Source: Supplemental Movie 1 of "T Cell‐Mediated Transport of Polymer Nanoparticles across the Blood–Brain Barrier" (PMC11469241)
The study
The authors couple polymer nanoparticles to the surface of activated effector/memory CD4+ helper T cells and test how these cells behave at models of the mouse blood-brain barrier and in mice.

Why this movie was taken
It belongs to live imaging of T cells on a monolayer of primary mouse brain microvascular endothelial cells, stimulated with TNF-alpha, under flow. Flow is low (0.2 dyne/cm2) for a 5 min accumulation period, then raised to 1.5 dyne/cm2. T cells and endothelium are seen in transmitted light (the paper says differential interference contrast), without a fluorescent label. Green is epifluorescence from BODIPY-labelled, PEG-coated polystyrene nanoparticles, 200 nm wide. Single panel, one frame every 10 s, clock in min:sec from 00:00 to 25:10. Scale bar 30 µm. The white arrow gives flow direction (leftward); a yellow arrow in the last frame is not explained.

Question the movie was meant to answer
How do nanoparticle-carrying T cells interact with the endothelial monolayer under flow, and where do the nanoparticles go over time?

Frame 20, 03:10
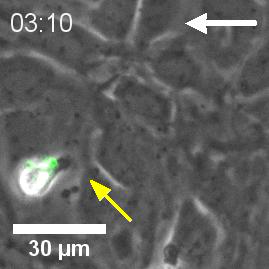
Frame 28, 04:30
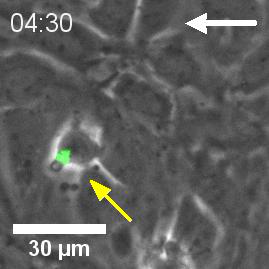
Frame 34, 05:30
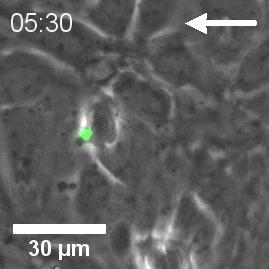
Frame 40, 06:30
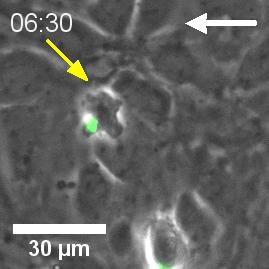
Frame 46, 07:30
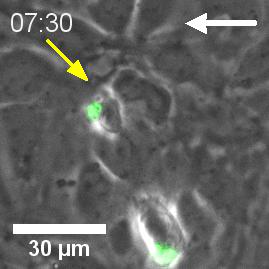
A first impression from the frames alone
The main particle cluster stays almost fixed relative to the endothelium while the T cell body moves past it, so cargo at the front base becomes rear cargo. Seen: at 03:10 and 03:30 the brightest particle patch lies on the upstream side of the round body, at the base of the new process. At 04:10 it is within about 2 µm of the same place on the monolayer, while the cell center has moved roughly 15 µm upstream, so the patch is now at the rear. Only after that does it travel with the cell. Notes 1 and 2 describe rearward gathering, not that the cluster stands nearly still on the substrate. Known: objects bound to the surface of crawling cells can be carried rearward by cortical or membrane flow. Inference: either rearward flow nearly matches crawling speed, or the patch is briefly held by endothelial contact and the cell flows past it. Endothelial anchoring would mean the particles take part in adhesion.

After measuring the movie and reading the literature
T cell moves past cargo while polarizing
In one T cell followed as it landed and began to move, the centre of its surface nanoparticles stayed within about 2 µm of one place for a minute while they gathered into one clump and the cell spread ahead of them, so they ended up at the tail; beads on crawling amoebae are already reported to behave similarly.

What cannot be decided comes first. The cause is untested: the files hold no membrane dye, no actomyosin perturbation and no faster imaging. The count is small: cargo passing from the upstream base to the tail with little net displacement is seen in 1 of 2 arrests followed. In Movie 2 the cargo was already at the rear on arrest and advanced about 4.6 µm in frames 18-24.

A T cell that has just landed on endothelium must choose a front and a tail. In this cell, after correcting for monolayer drift, the centre of all green stays within about 1.2 µm of its landing position until frame 25 and is 1.9 µm away at frame 26. In frames 20-26 the front advances 10.3 µm and the cell centre 8.7 µm, less than the 15 µm stated. Green at the base of the upstream process is then at the rear. By frame 28 the cargo has moved 5.9 µm.

A single fixed cluster is not what the full-rate frames show. The brightest patch goes about 2.1 µm forward by frame 23 and about 1.9 µm back by frame 25, the motion the first reader said would refute the claim. It holds less than half of the green in frames 20-24; two equal peaks appear in frame 25 and one in frame 26. The stillness is largely that of an average over converging particles. White saturation hides up to about a quarter of the green, but frame 19, without the cell body, has nearly the same centre.

From frame 26 the cluster keeps 14-16 px from a tail knob as both move upstream. I infer that particles gather near a uropod that has not yet retracted and are then towed. The early tail lag itself could not be measured. Endothelial anchoring as main cause fits poorly, since the main patch moves and no green is left behind; a brief hold is not excluded.

In Movie 10 a cluster stays within about 2.2 µm for 4 min while the cell passes it, but during crossing, where the pore could hold it. Movie 4 is the same recording.

The paper shows both end states in Figure 8 and says particles cluster at the uropod after polarization. Figures S7, S11 and S12 were read as captions only; no calls remain. Beads on crawling Dictyostelium are already reported to stay still on the substratum and collect at the rear, though a labelled receptor behaved otherwise (abstract). This is a single-cell, coarse T cell example of a known behaviour.

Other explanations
1) Particles held by endothelial contact. For: near-zero net displacement; particles are left on the monolayer in the paper's static migration assay (Figure S6 caption) and in Movie 10, at or after crossing. Against: the brightest patch moves 2.1 µm forward and back, green converges from separate patches, and by eye no green is left behind when the cluster leaves. A brief hold of part of the cluster at frames 25-26 is not excluded. About 0.08. 
2) Treadmilling of one cluster, rearward flow matching crawl speed. For: amoeba precedent, zero net motion. Against: the patch moves forward first, and most of the green is outside it. As sole explanation about 0.08; as a component it is untested. 
3) Display masking or drift. For: saturation hides up to about 25% of green and the field drifts. Against: drift corrected; frame 19 without cell body has nearly the same centroid. About 0.03. 
4) Round body rotating or rolling. For: patches change place on the round body. Against: the process keeps its direction in frames 20-24 by eye; not measured. About 0.06.

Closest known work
Nearest opened: PMC5636814 (passages). Bleached membrane zones in crawling Dictyostelium move rearward relative to the cell but not relative to the substratum; its discussion says beads on the dorsal surface did not move relative to the substratum and accumulated at the rear. Same: cargo still on substrate, ends at rear. Differs: amoeba, steady crawling. Left as new: one T cell on brain endothelium, at first polarization, where the cargo is several patches that converge and the main one moves forward before returning. 
PMC3575654 (the bead paper those authors cite; not in the open collection, a check, not read). 
PMC12849310 (passages): cites beads still on the substratum in adherent cells; in detached cells beads showed no net displacement. 
PMC3131241 (passages): flotillins, PSGL-1 and ERM cap and go to the uropod in stimulated T cells; no cargo tracking. 
PMC3770602 (abstract only): against a universal rule, labelled receptor on amoebae stays fairly stationary in the cell's frame and is not swept rearwards. 
PMC11469241 (source, passages): uropod clustering, no kinematics.

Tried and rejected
First Movie 2 drift estimate by phase correlation failed because of moving cells; replaced by patch matching, two of whose four patches matched weakly, 0.42-0.59. The Movie 2 cell mask used that failed drift and is not quoted. Rear edge by kymograph clipped at the axis start in frames 20-23, so early tail lag is unmeasured. Knob template at frame 24 (NCC 0.51) and jumps at frames 25 and 32 not used. Endothelial anchoring rejected as main cause, not excluded as a brief contribution. Movie 10 drift is integer-pixel only. Searches on nanoparticles at the uropod returned no direct T cell cargo tracking. Movies 5, 6, 8, 9 and 11 not opened.

